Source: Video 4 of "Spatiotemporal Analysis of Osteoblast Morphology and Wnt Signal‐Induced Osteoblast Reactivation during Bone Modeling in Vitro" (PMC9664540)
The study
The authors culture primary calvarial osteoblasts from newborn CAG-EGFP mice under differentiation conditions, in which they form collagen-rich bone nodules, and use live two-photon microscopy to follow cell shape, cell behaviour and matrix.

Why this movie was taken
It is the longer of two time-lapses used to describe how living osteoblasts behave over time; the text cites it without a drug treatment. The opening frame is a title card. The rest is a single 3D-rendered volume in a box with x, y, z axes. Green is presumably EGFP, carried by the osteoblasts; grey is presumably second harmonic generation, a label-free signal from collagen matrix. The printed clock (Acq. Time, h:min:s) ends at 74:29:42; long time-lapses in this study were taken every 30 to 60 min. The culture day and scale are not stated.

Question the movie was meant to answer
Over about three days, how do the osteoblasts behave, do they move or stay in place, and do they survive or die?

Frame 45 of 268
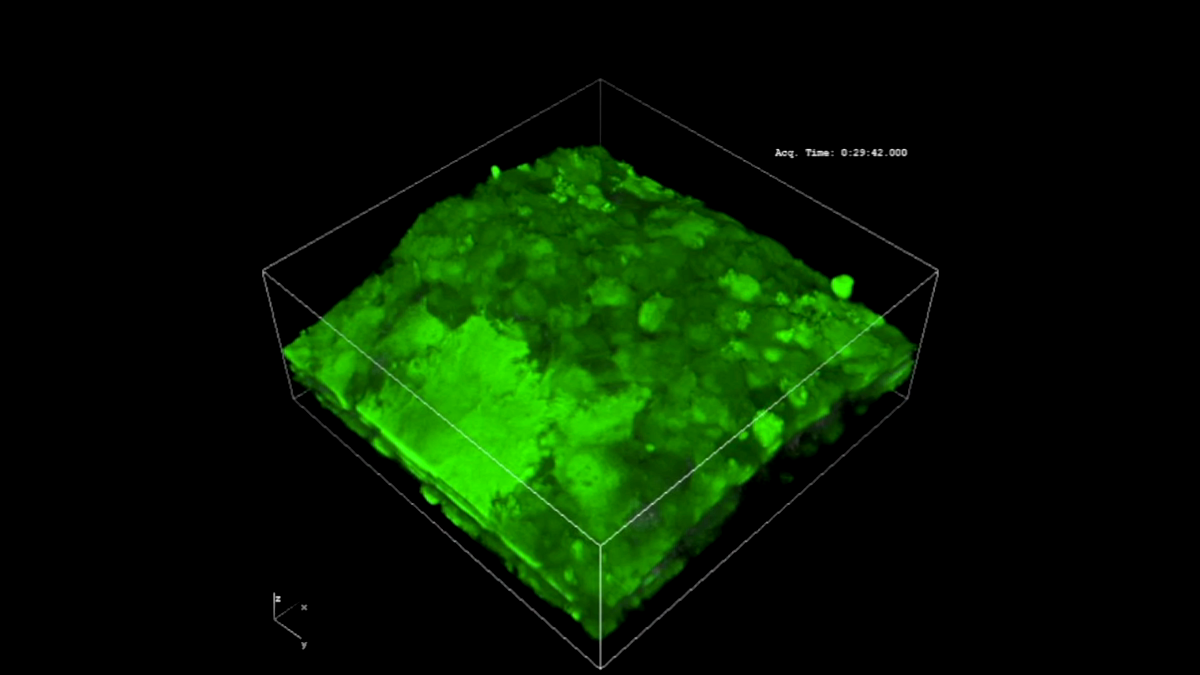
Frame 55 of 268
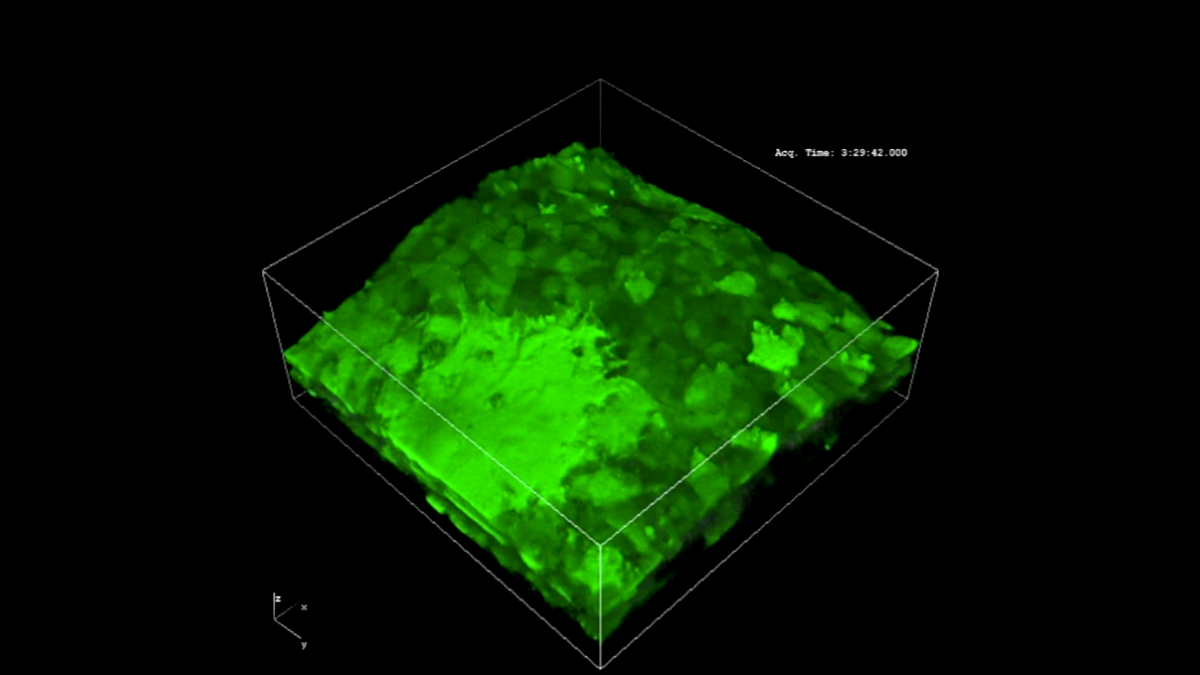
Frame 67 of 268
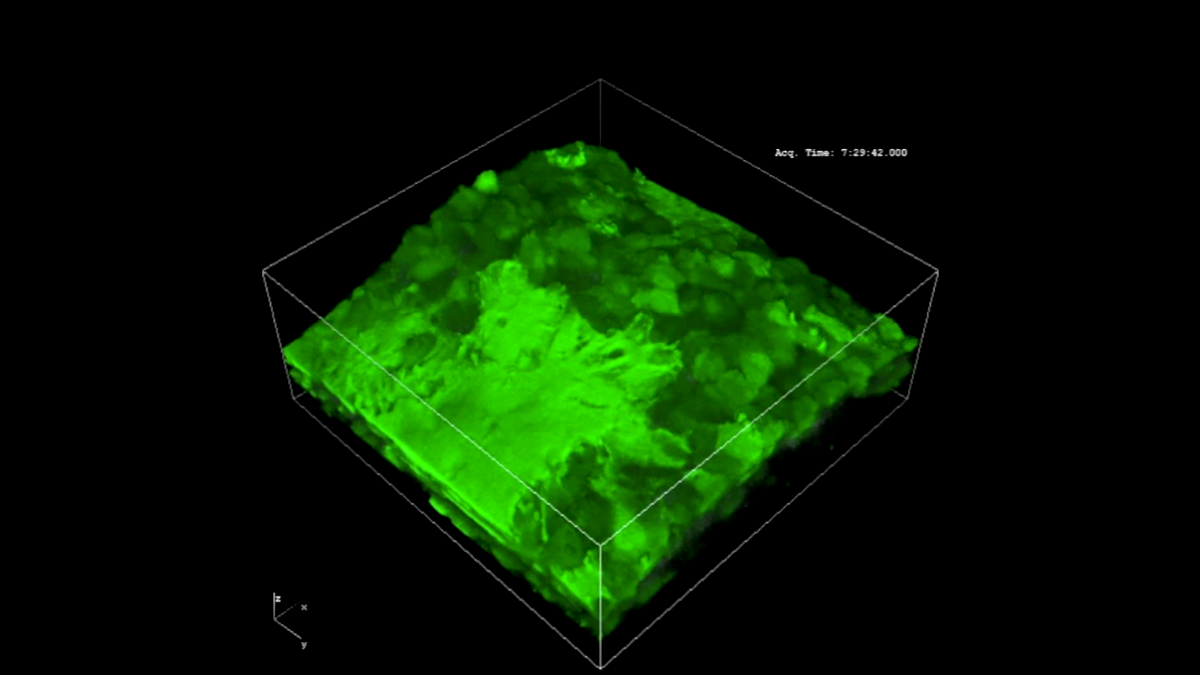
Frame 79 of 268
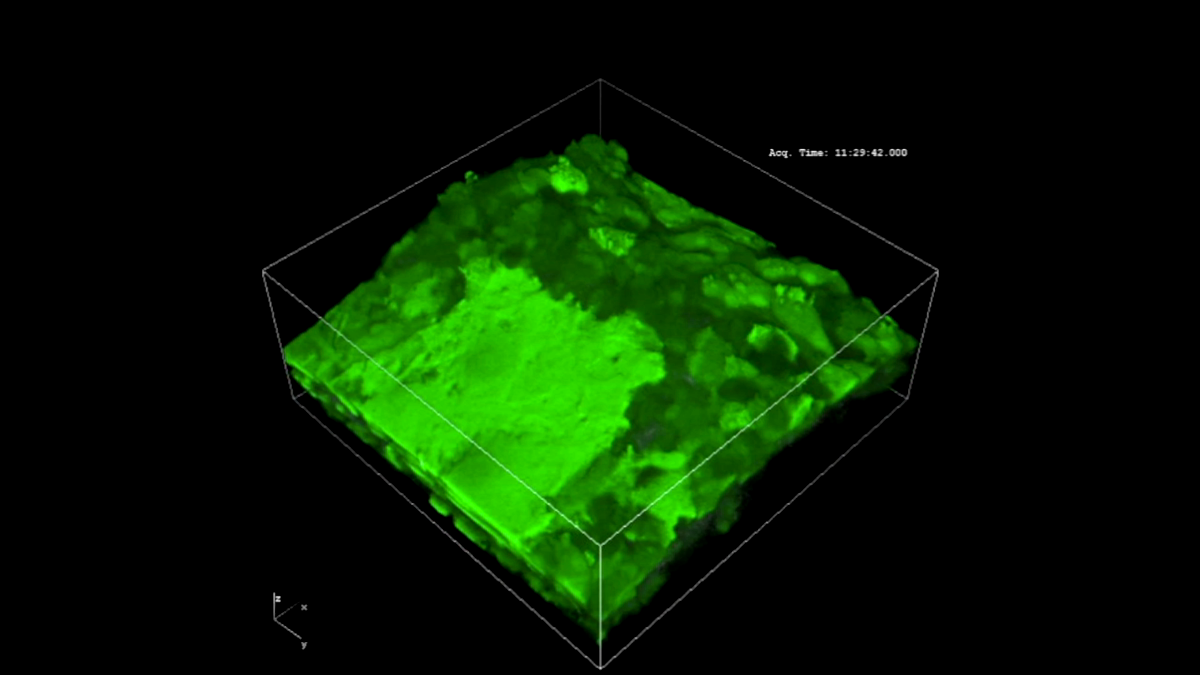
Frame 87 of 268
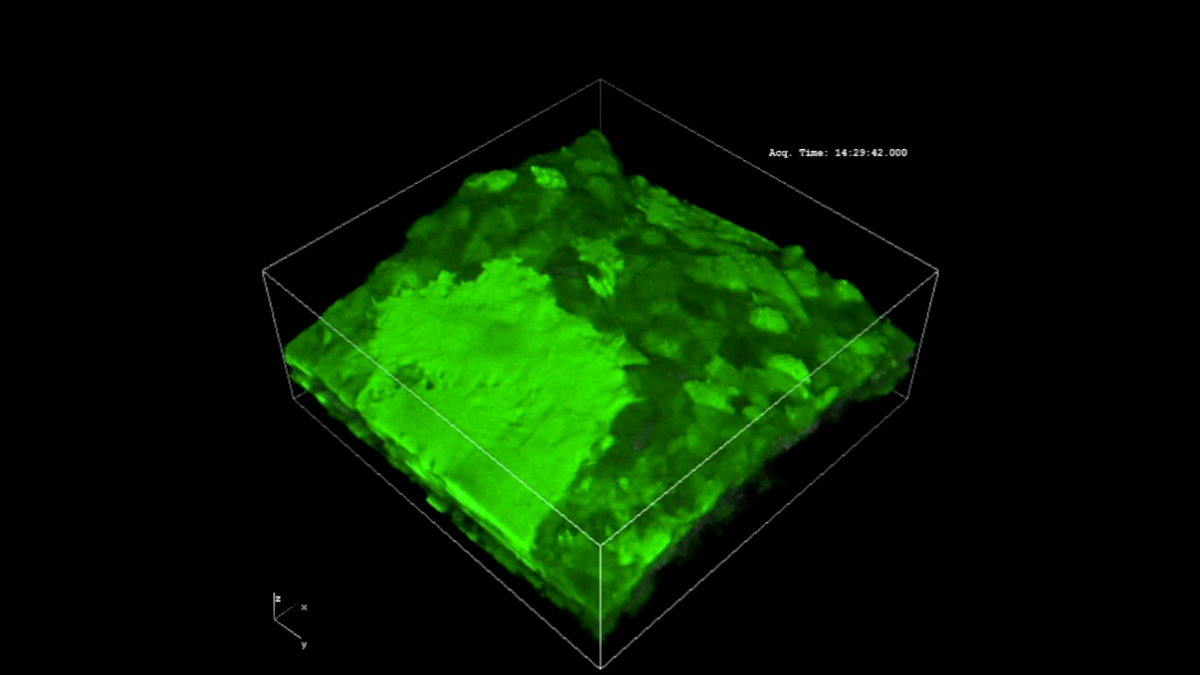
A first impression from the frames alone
A bright, very flat, mobile sheet covers half of a nodule made of small domed cells, with a sharp boundary between the two. Seen: from first to last frame two surface populations sit side by side. One is an extremely flat, uniformly EGFP-bright sheet with active lobes, fingers and ruffled edges. The other is dimmer, small, polygonal or domed cells. I see no lasting intermediate form; the boundary moves by many small-cell widths yet stays sharp. The bright cover grows from one patch to roughly half the surface by about 50-56 h, partly by a second sheet from the cut side. Inference: this could be a lining-cell-like or less differentiated layer, or fibroblastic cells, gliding over differentiated osteoblasts. The background describes only osteoblasts in general. Brightness alone is not identity, because CAG expression and optical depth differ.

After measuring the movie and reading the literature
Flat bright sheet shifts over bone-forming cells
In one living bone nodule grown in a dish, a very flat bright sheet with a moving edge advances and retreats beside smaller rounded cells for three days, covering up to about half of what is visible; whether it slides over living rounded cells, and what kind of cell it is, could not be tested.

This is one nodule in one movie, and the key test is missing. To show that the sheet glides over living domed cells one would need sections, or domed cells followed under it and out again. Neither was possible from the rendering: 0 cells were followed. What follows is what can be seen.

A very flat, EGFP-bright sheet lies beside small domed cells from the first volume to the last of 75 hourly volumes. Rendered brightness has two main modes, 81 and 209 at 10 h and 66 and 183 at 55 h, with little clipping in the video. The boundary is narrower than about one domed cell in the volumes sampled to 50 h, and broader at 60-70 h.

The first reader's account needs correcting. The sheet does not simply grow: bright cover is 27% of the projected body at the start, about 38% at 10-27 h, about 31% near 32 h, about 50% at 53-55 h and 41% at the end. Intermediate forms occur: flat half-bright cells join it early, a half-bright second sheet enters from the cut side, extra brightness peaks appear in 2 of 8 volumes tested, and after 60 h part of the cover thins and opens.

The edge has ruffles and fingers, the trailing side has fibres, and one lobe separates and is rejoined. On one of two lines the front advances twice and retreats twice, the main advance by about 3-4 domed-cell widths by eye. Where it withdraws, domes or grey matrix are seen. I think a crawling upper layer is the likeliest main cause, about 65%. Flattening in place is the main rival, and the joining half-bright cells speak for it.

Identity is open. A cFMS inhibitor in the medium argues against an osteoclast-like cell. Lining-like, less mature and fibroblastic cells remain, and rendered brightness cannot decide.

The paper cites this movie only for motile cuboidal cells with little apoptosis. Its Fig. 1C shows similar flat cover as stills, read as osteoblasts changing shape. The nearest paper opened, from the same group, describes a canopy of flat osteoblasts above spherical ones in resorption pits; calvarial layers are also known to move together. None of the other 5 movies shows the front; Video 3, over 9 h, has no such sheet, and most of the others cannot test it.

So this is a new case of a known kind. Its use is a caution, not a finding: stills days apart might count covering as flattening.

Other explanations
1. In-place flattening of domed osteoblasts, the change the paper describes between Days 7 and 21. For: half-bright flat neighbours join the sheet. Against: the front retreats within hours and domes or matrix are then seen, though no cell was followed, so rounding-up again is not excluded. About 23% as main cause; likely a contributor.
2. Rendering or depth effect: alpha rendering with shading could make a smooth top surface look brighter. For: rendered brightness is not a concentration, and both modes fall over time. Against: motile fringed outline and a lobe that separates. About 5% as the whole explanation; it may exaggerate the contrast.
3. Macrophage or osteoclast-like giant cell. For: size and fringed edge. Against: the stated medium contains cFMS Receptor Inhibitor II to suppress macrophage-lineage cells. No nuclei were counted, so the number of cells in the sheet is unknown. About 5%.
4. Drift or crop: the stacks were aligned by hand and the surface changes height. Drift alone cannot separate and rejoin a lobe, but it was not measured and may add to the front's displacement. About 2%.

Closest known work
Nearest: PMC10982105 (passages opened), same group's culture system with osteoclasts: spherical osteoblasts below a 'canopy-like structure composed of flat osteoblasts', and bone surface covered with flat osteoblasts. Same: flat layer above rounded cells. Different: in resorption pits, and no moving front in the passages read. What is left as new is only the hourly, reversible motion of a flat cover on one nodule without osteoclasts.
PMC9664540 (source, opened): same culture; flattening on nodules and flat patches in Fig. 1C; reads flat cover as a change of shape.
PMC6759523 (passages opened): live calvarial cultures with coordinated cell-layer motion and rounded, ruffling nodule cells unlike the surrounding monolayer, all in motion; no bright flat sheet over a nodule in the passages read.
PMC6556159 (not opened, search opening only): calvarial preparations are easily contaminated by fibroblasts; a lead for the fibroblastic rival.

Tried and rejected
Blob-scale analysis to size domed cells gave a nearly flat curve in both regions, with no usable peak, so cell widths are by eye. No scale is given, so no speed is quoted. Nuclei in the sheet, drift and single-cell tracks were not measured. The soft dark spot in the sheet was not used because it may be shading. Output clipping, repeated frames and threshold choice were checked and do not explain the sheet.

